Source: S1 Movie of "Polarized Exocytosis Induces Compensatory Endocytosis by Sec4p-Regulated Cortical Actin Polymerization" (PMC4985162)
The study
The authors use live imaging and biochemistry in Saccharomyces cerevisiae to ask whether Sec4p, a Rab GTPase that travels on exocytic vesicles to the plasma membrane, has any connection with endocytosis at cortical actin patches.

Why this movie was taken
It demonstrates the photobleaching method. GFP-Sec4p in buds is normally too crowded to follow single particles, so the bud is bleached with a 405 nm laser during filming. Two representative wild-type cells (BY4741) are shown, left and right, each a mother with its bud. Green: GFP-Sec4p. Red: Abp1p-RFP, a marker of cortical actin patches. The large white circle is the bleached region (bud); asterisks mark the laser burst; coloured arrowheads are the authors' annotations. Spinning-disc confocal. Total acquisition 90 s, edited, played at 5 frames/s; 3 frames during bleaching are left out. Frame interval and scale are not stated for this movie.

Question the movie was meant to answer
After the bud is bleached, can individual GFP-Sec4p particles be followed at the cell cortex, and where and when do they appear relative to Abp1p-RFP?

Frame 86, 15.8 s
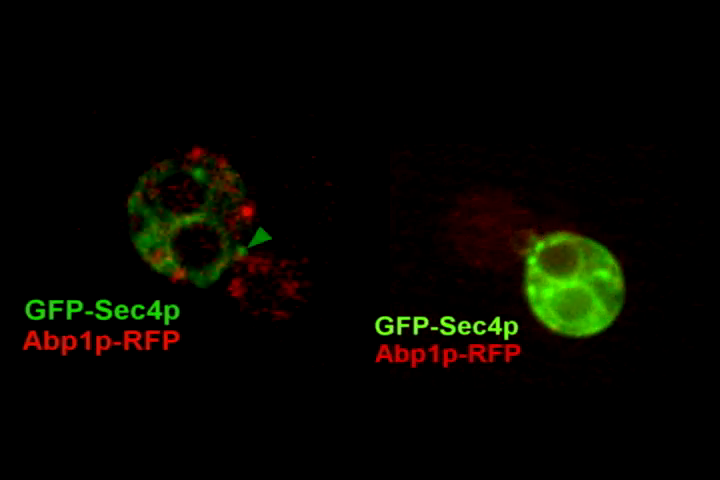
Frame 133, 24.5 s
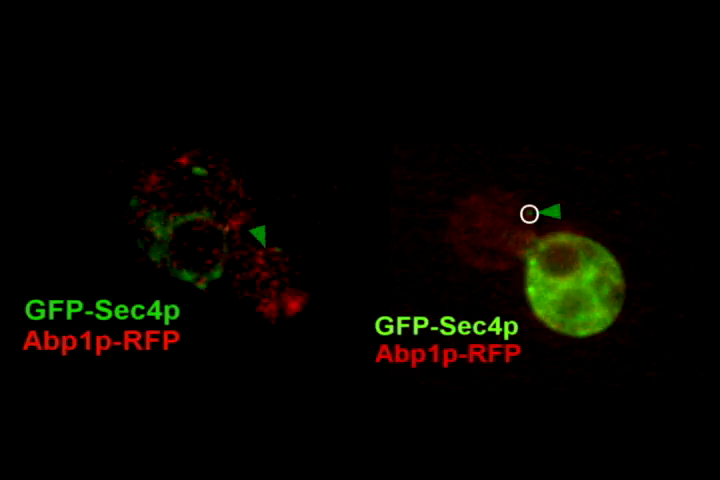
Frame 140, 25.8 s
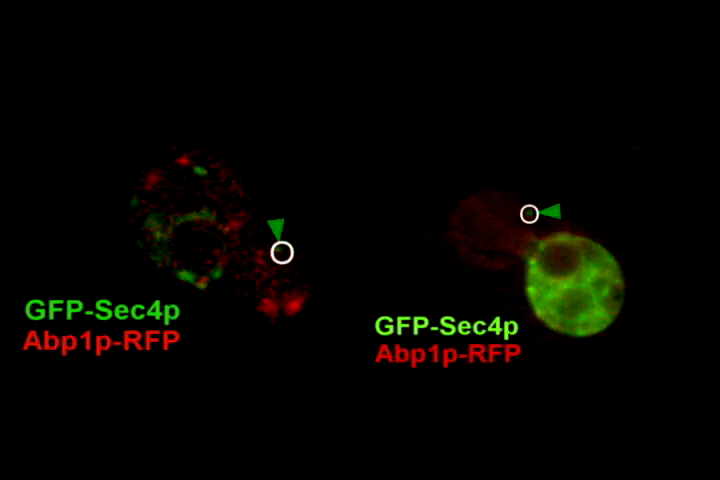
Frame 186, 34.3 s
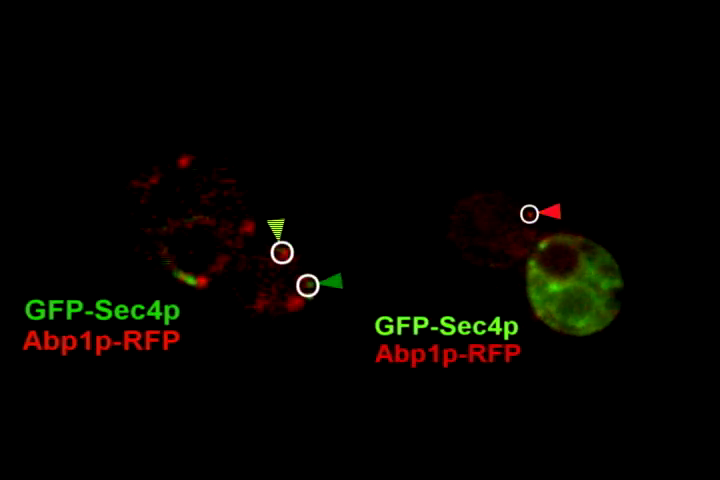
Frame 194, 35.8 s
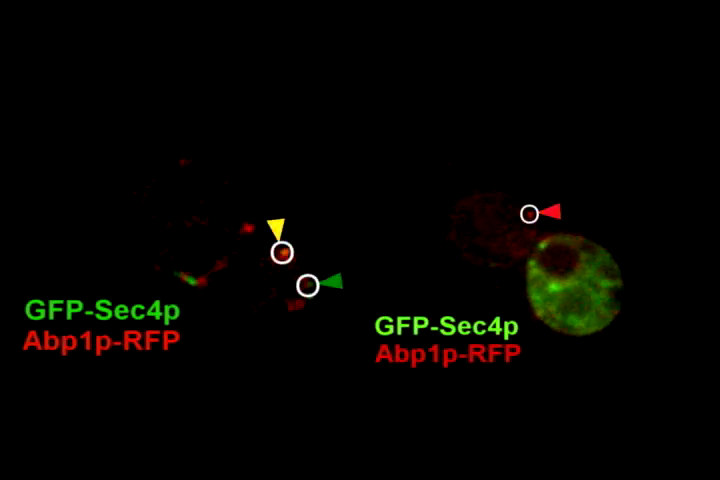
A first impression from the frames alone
A Sec4p particle delivered through the neck may found the place where endocytic actin later assembles. A Sec4p particle appears at the neck at 15.8 s, lies inside the dark bud by 18.7 s and is compact at the cortex by 21.5 s. A faint speck slightly farther along the cortex then holds still from 24.5 s and gains Abp1p from about 32 s. If this is one object, a secretory carrier arrived before the endocytic actin and may have supplied Sec4p to the site or helped choose its position. The link is weak because the signal dims and shifts between 21.5 and 24.5 s.

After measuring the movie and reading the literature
Sec4 enters bud; site founding not shown
Fluorescent Sec4 enters the bleached bud and a faint Sec4 spot precedes actin at one cortical site, but the incoming signal drops by about nine tenths and shifts sideways before that spot is seen, so one particle founding the site is not shown, and the paper already reports Sec4 arriving after coat proteins and before actin.

In budding yeast, Sec4 rides secretory vesicles through the neck into the bud. The first reader saw such a signal enter a bleached bud and asked whether it founded the spot where endocytic actin later formed. The deciding tests are missing: no coat marker was imaged in this cell, and frames are too sparse to prove identity.

The main events are real, in one event in one cell. A green body lies at the mother's edge of the neck (frame 88), green is inside the bud by 97 and compact at 119-130, and a faint speck lies farther along from 133. Abp1 rises there from about 166 and peaks near 220, after green peaks near 197; green then vanishes. An equally red patch elsewhere has essentially no green.

The single-particle reading is not secure. At frame 97 the neck body and new green inside the bud coexist; at 105 the signal is a long streak with a second maximum ahead of it. Between 126 and 136 green falls 88% and shifts 11-12 pixels, while mother green falls 19%. In favour of one particle, direction is continuous and only one object is seen at 126 and at 136. About 22 Sec4 vesicles enter a bud per minute, and successive vesicles can look like one long event. Part of the stillness is encoding.

Abp1 is a late marker, so Sec4 preceding it says little about who chose the place. Sec4 peaks before Abp1 at 4 of 5 circled S1 sites and ties at one; in S4 1 of 3 is clear and 2 tie. The sites were chosen by the authors, and 1 of 5 in S1 has a visible path from the neck. Coat clearly precedes Sec4 at 2 of 5 S2 circles and 1 of 3 S3 circles. The rest are overlapping or crowded, and at two S3 circles earlier Sec4 signal was already in the disc, which counts against a clean order in these movies. The stronger evidence is the paper's own: Sec4 always follows Sla1 and Las17, plotted in Fig 1, and its model has Sec4 acting after coat proteins initiate the site.

So 'Sec4 arrives before endocytic actin and is supplied by secretion' is the authors' conclusion, and their arrowheads follow this signal. 'Helped choose the position' is disfavoured by the published order but untested here (about 0.07). My reading, that carriers arrive, most signal is lost, and a small Sec4 signal joins a probably coated site, is inference at about 0.65. Secretion may still promote initiation through v-SNARE cargo; this movie does not test that. Faster filming of one carrier with an early coat marker would decide.

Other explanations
A. One carrier supplies this site's Sec4, loses most of it and stays. For: continuous direction, similar step sizes, authors' arrowheads, one object at 126 and 136. Against: -88% in one image interval, coexisting maxima in frames 97-113; visible path at only 1 of 5 S1 sites. About 0.3; compatible with a coat being there first.
B. Arrival founds or positions the endocytic site. For: Sec4 before Abp1 here; Sec4 signal earlier than Sla1 in 2 of 3 S3 discs. Against: Abp1 is a late marker; published order puts Sla1 and Las17 first; 3 of 8 coat circles clearly so in my traces and none clearly the reverse for the circled Sec4 rise. Not tested at this site. About 0.07.
C. Speck is a separate carrier or low cortical Sec4. For: second maximum ahead of the streak in frame 105; vesicle traffic rate. Against: no second track resolved to (278,249). About 0.5.
D. Bleed or annotation artefact. Against: bright red patches without green; speck precedes the ring. Under 0.03.
E. Hot-spot with successive vesicles (PMC9671497), a form of C, which could prolong the green from 24.5 to 37 s. Not resolvable here.

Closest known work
PMC4985162 (opened; nearest): same sequence and timing; places Sec4 after coat assembly. Left as new: only the unproven continuity of one carrier from neck to patch, in 1 event, which the authors' arrowheads already imply.
PMC9671497 (opened in part): GFP-Sec4 vesicles, about 22 entering per minute, tether about 5 s then rapidly lost, hot-spots that look like one long event at low time resolution; not about actin patches.
PMC13200705 (opened in passages): secretion-delivered Snc2 with anionic lipids recruits Yap1802, an early endocytic factor; similar idea through v-SNARE cargo.
PMC11451990 (not opened; abstract opening only): early adaptors and initiation in polarized cells.

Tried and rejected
Bleed and ring/arrowhead artefact: rejected. General dimming as cause of the drop: rejected using mother signal. Stillness as docking: weakened by frozen pixels. Neck paths to other S1 sites: in the right cell green lies near the neck but no track was resolved to (529,214), where a spot is in place by frame 113. First right-cell ring coordinates were wrong and were redone. My earlier counts were too favourable: S1 is 4 of 5 rather than 5 of 5, and S3 is 1 of 3 unambiguous rather than 3 of 3. S2 rings 3 and 4 overlap in position. Fixed discs in crowded S3/S4 buds include neighbours, so those traces are weak. No chance-level or randomised-site test was run.

